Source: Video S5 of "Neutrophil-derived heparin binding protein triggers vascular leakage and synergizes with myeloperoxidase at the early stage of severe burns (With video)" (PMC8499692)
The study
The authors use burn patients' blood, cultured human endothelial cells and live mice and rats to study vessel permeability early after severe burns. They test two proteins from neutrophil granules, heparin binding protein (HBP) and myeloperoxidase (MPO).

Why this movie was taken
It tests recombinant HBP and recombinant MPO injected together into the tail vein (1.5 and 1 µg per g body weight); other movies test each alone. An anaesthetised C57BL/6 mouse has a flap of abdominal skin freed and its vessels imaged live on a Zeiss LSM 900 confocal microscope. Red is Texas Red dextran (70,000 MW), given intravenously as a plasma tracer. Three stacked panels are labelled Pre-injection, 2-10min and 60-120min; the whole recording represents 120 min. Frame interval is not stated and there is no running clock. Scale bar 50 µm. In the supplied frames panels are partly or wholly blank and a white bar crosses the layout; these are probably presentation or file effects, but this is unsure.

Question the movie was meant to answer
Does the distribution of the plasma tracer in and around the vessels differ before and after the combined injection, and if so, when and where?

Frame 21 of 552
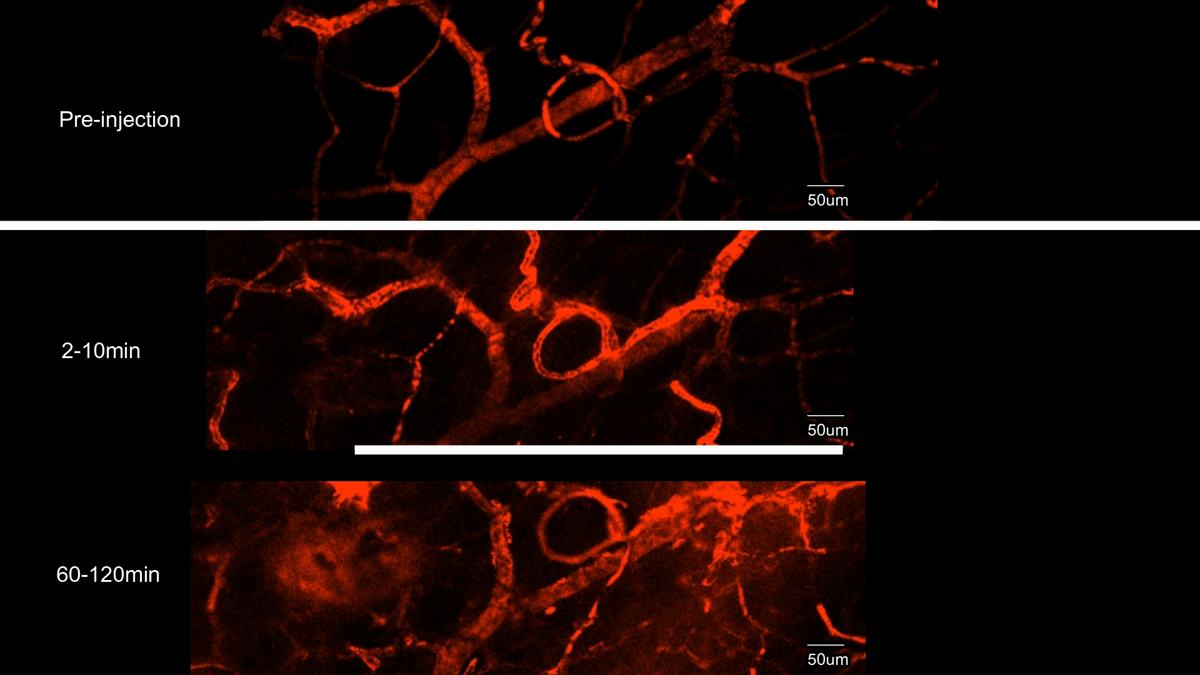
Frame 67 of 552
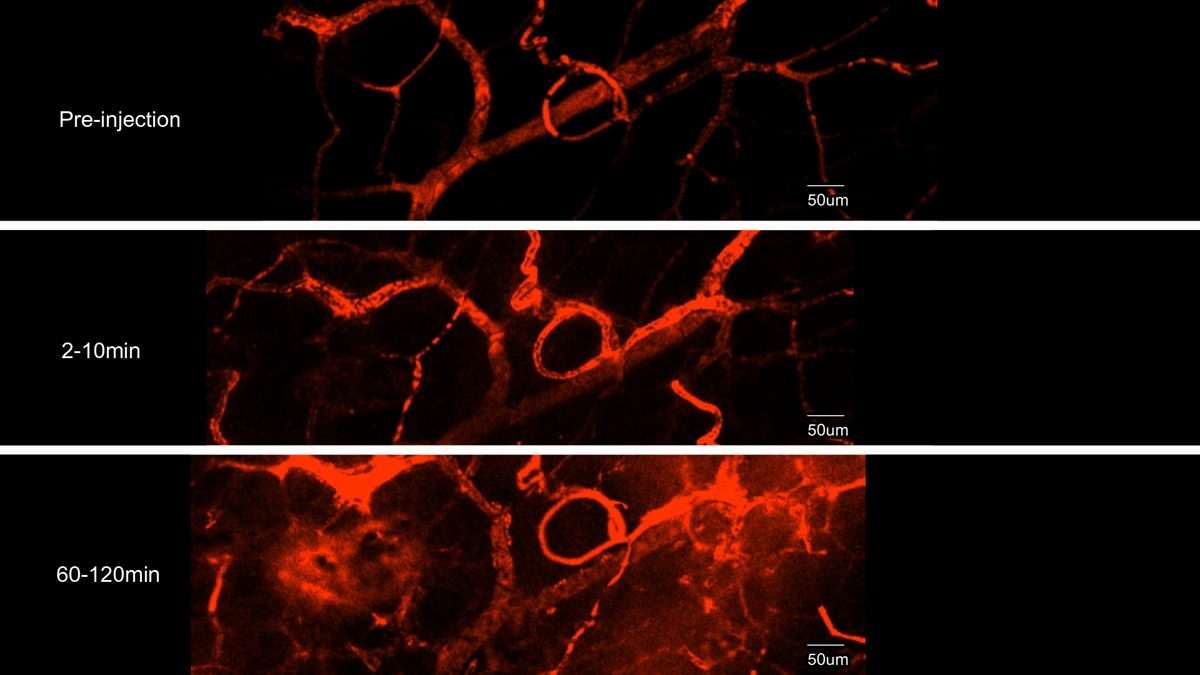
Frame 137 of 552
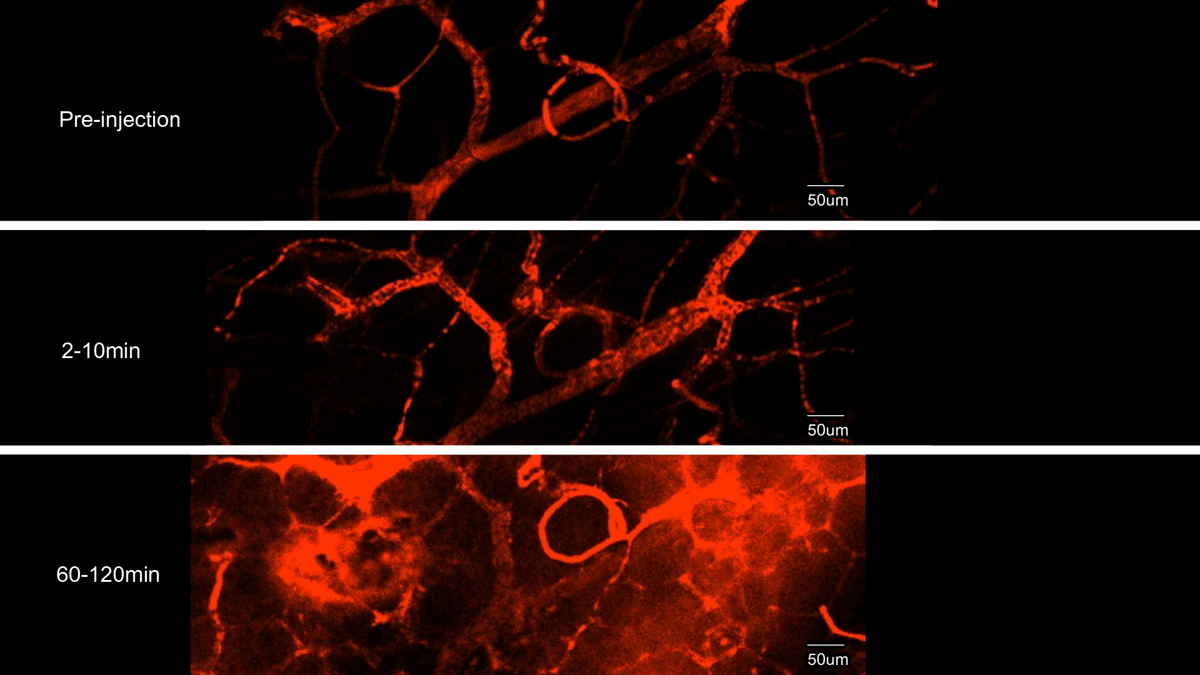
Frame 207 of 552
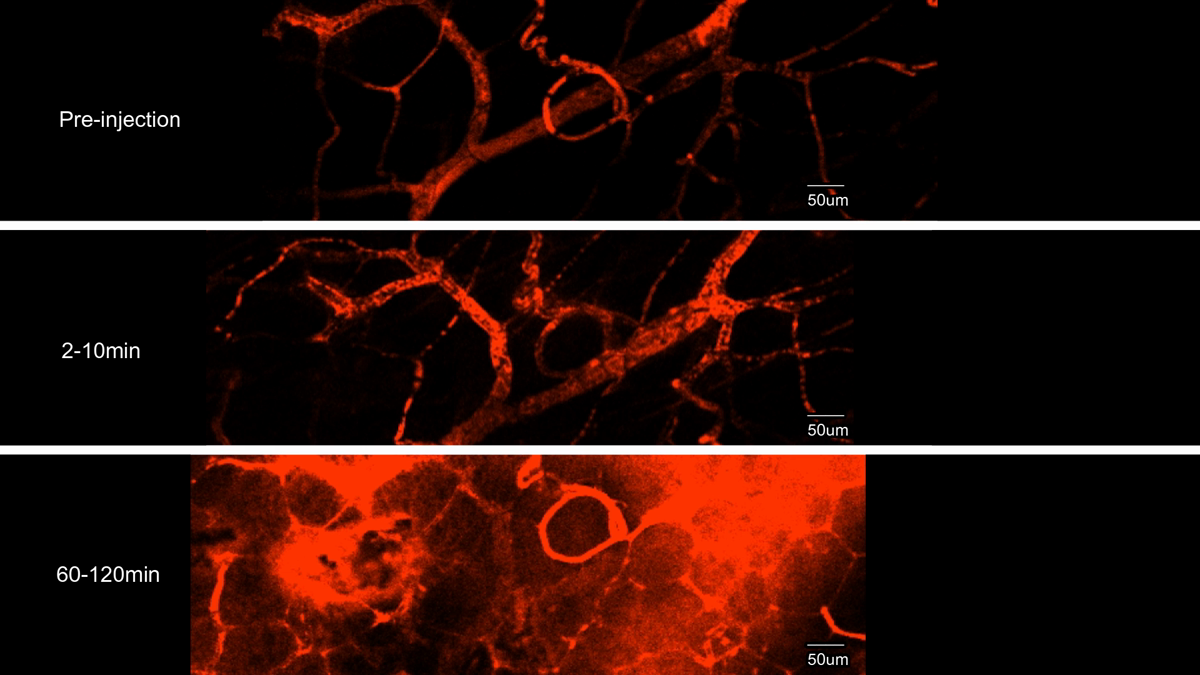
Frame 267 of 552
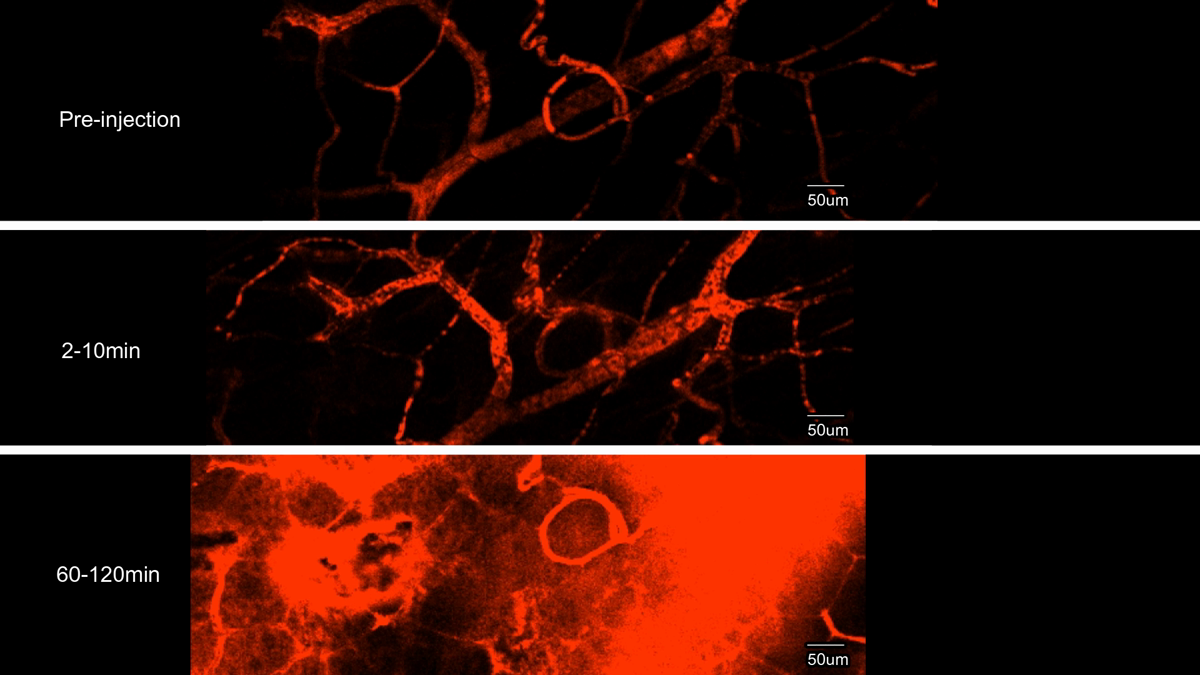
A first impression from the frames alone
The loop keeps a sharp wall while vessels around the trunk's branching end sit in a dense dextran pool. Seen: from the first late view, dextran is dense and ragged around the branching end, while the loop stays a distinct ring with a darker interior. The same tissue is dark at 2–10 min when the loop is resolved. Known: in many beds venules leak more readily than arterioles. Inference: vessel segments may differ in junction or glycocalyx sensitivity to circulating HBP plus MPO. The sharp wall may also reflect loop depth, because the source of the pool is never seen opening. Vessel identity is unproven.

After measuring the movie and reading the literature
Leaked dye pools patchily; loop merely lies outside
In one mouse, an hour or more after two neutrophil proteins were injected, dye lay in two dense patches of skin while a small vessel loop stayed sharp, but so did all five other vessel stretches measured outside the largest patch, so the movie does not show that the loop's kind of vessel resists leakage.

The tests that would decide this, unsaturated z-stacks, vessel labels, flow direction, a 120 min vehicle flap and images from 10-60 min, do not exist here. Cause, vessel class and mechanism are therefore untested. What follows is a spatial reading of one mouse.

The contrast is real. Early in the late panel the loop wall reads 176, its interior 19 and its left collar 28, while tissue background at the branching end is 68-86; at 2-10 min it was 5-6, with a brighter loop. Simple extra gain is an unlikely cause, though loop brightness also depends on focus.

The step from the loop to its vessel class is not supported. Besides the loop, 5 of 5 profiles I drew outside the branching-end pool, across the trunk twice, the left vessel and two thin vessels, also drop to dark tissue, though one side of the left thin vessel is hazier. Both profiles at the branching end are embedded. A second pool lies on the left. In all three panels a slender vessel seems to run from the loop along the trunk into the flooded node, which would put one vessel path both outside and inside the pool; I could not trace it in depth. Early collar haze is raised in only 2 of 8 sectors, those facing trunk and pool.

Some results go against me. The loop interior rises to 141-149 and exceeds its left collar; at frame 304 one left sector falls from 73 to 48 moving away from the loop. Interior follows far-left background (0.92) but only weakly two other dark regions (0.44, 0.39). Late leakage from the loop is thus not excluded. The wall is clipped from about frame 84, and clipped area goes 2%, 38%, 11%, 22%, so later frames cannot settle it. Loop and trunk swap focus at 2-10 min.

Elsewhere, local accumulation appears in 3 of 5 movies opened: S6 and S3 by measurement, S4 by eye; sham shows none in 30 min. Only S6 has a plume beside a converging branch (0 to 25), and there a thin-vessel flank reaches 12.7 and a capillary cluster 14.4, so thin vessels are not all tight.

The paper reports leakage overall; Fig. 3i, which shows this injection in another field, gives no vessel map. Vessel-type-dependent dextran leakage in mouse skin is known for VEGFA (PMC6048163). What is left is one unlabelled example. My reading: patchy leakage with the loop outside the patches, about 62%; selective resistance about 15%.

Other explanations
1. Loop is a leak-resistant arteriolar segment, branching end venular (first reader). About 15%. For: venules are considered the main leak site in most organs (PMC6048163); coiled feeder. Against: wide trunk and left vessel also lack halos early, loop's apparent continuation enters the pool, interior fills late. No labels or flow.
2. Depth: loop and pool in different planes. About 13% as main reason, likely contributes. For: loop and trunk swap focus at 2-10 min. Against: loop, node and pool are bright together in frames 24-60.
3. The loop also leaks, but later. About 5%. For: late interior above collar, left sector 73 to 48. Against: 6 of 8 sectors dark early; values move with focus or gain changes.
4. Gain, clipping or splices. About 3% as main reason. They shape the later solid pool and jumps at 461-474 but not the early contrast.
5. Other, about 2%. Separately, handling, light or tracer time rather than HBP/MPO may cause the pools: sham lasts 30 min only. That concerns cause, not the spatial reading.

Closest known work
Nearest opened: PMC6048163 (passages), mouse ear skin: VEGFA-induced dextran leakage with vessel-type-dependent kinetics, from capillaries and venules lacking Claudin-5 reporter. Same: leakage at some vessels and not others in mouse skin. Differs: local VEGFA, vessel class proven. Left as new: only one unlabelled example under injected HBP plus MPO.
PMC8499692 (source, opened): same movie, leakage reported overall.
PMC4497677 (passages): histamine, mouse ear, 70 kDa dextran leakage measured as marked areas near artery/vein pairs.
PMC4999480 (passages): HBP release and vascular permeability in mice; keyword search found no vessel-level imaging.
PMC4935938 (abstract only): neutrophil-released HBP and leakage.
PMC5976979 (abstract only): leakage from exteriorised cremaster venules.

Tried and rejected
Pure gain change for the early pool: unlikely, loop dimmer but tissue brighter than at 2-10 min. Frame 461 as a replayed earlier frame: no match (best 0.78, unregistered). Uniform gain jump at 461-474: ratios widely spread, so focus or mixed change more likely. Growth rate from later frames: rejected, clipped and non-monotone. A single global haze explaining the loop interior: only partly, since it tracks far-left background (0.92) but not two other dark regions (0.44, 0.39). Fixed boxes for 2-10 min trunk and loop interior were misplaced when the panel shifted (54 at frame 300) and not used. Sham boxes: one overlapped a vessel (22.5) and one gave 9-10 in two views, so they were not used; green was subtracted, which lowers sensitivity, so sham absence rests mainly on the images. Searches for HBP or MPO leak maps by vessel segment found none.

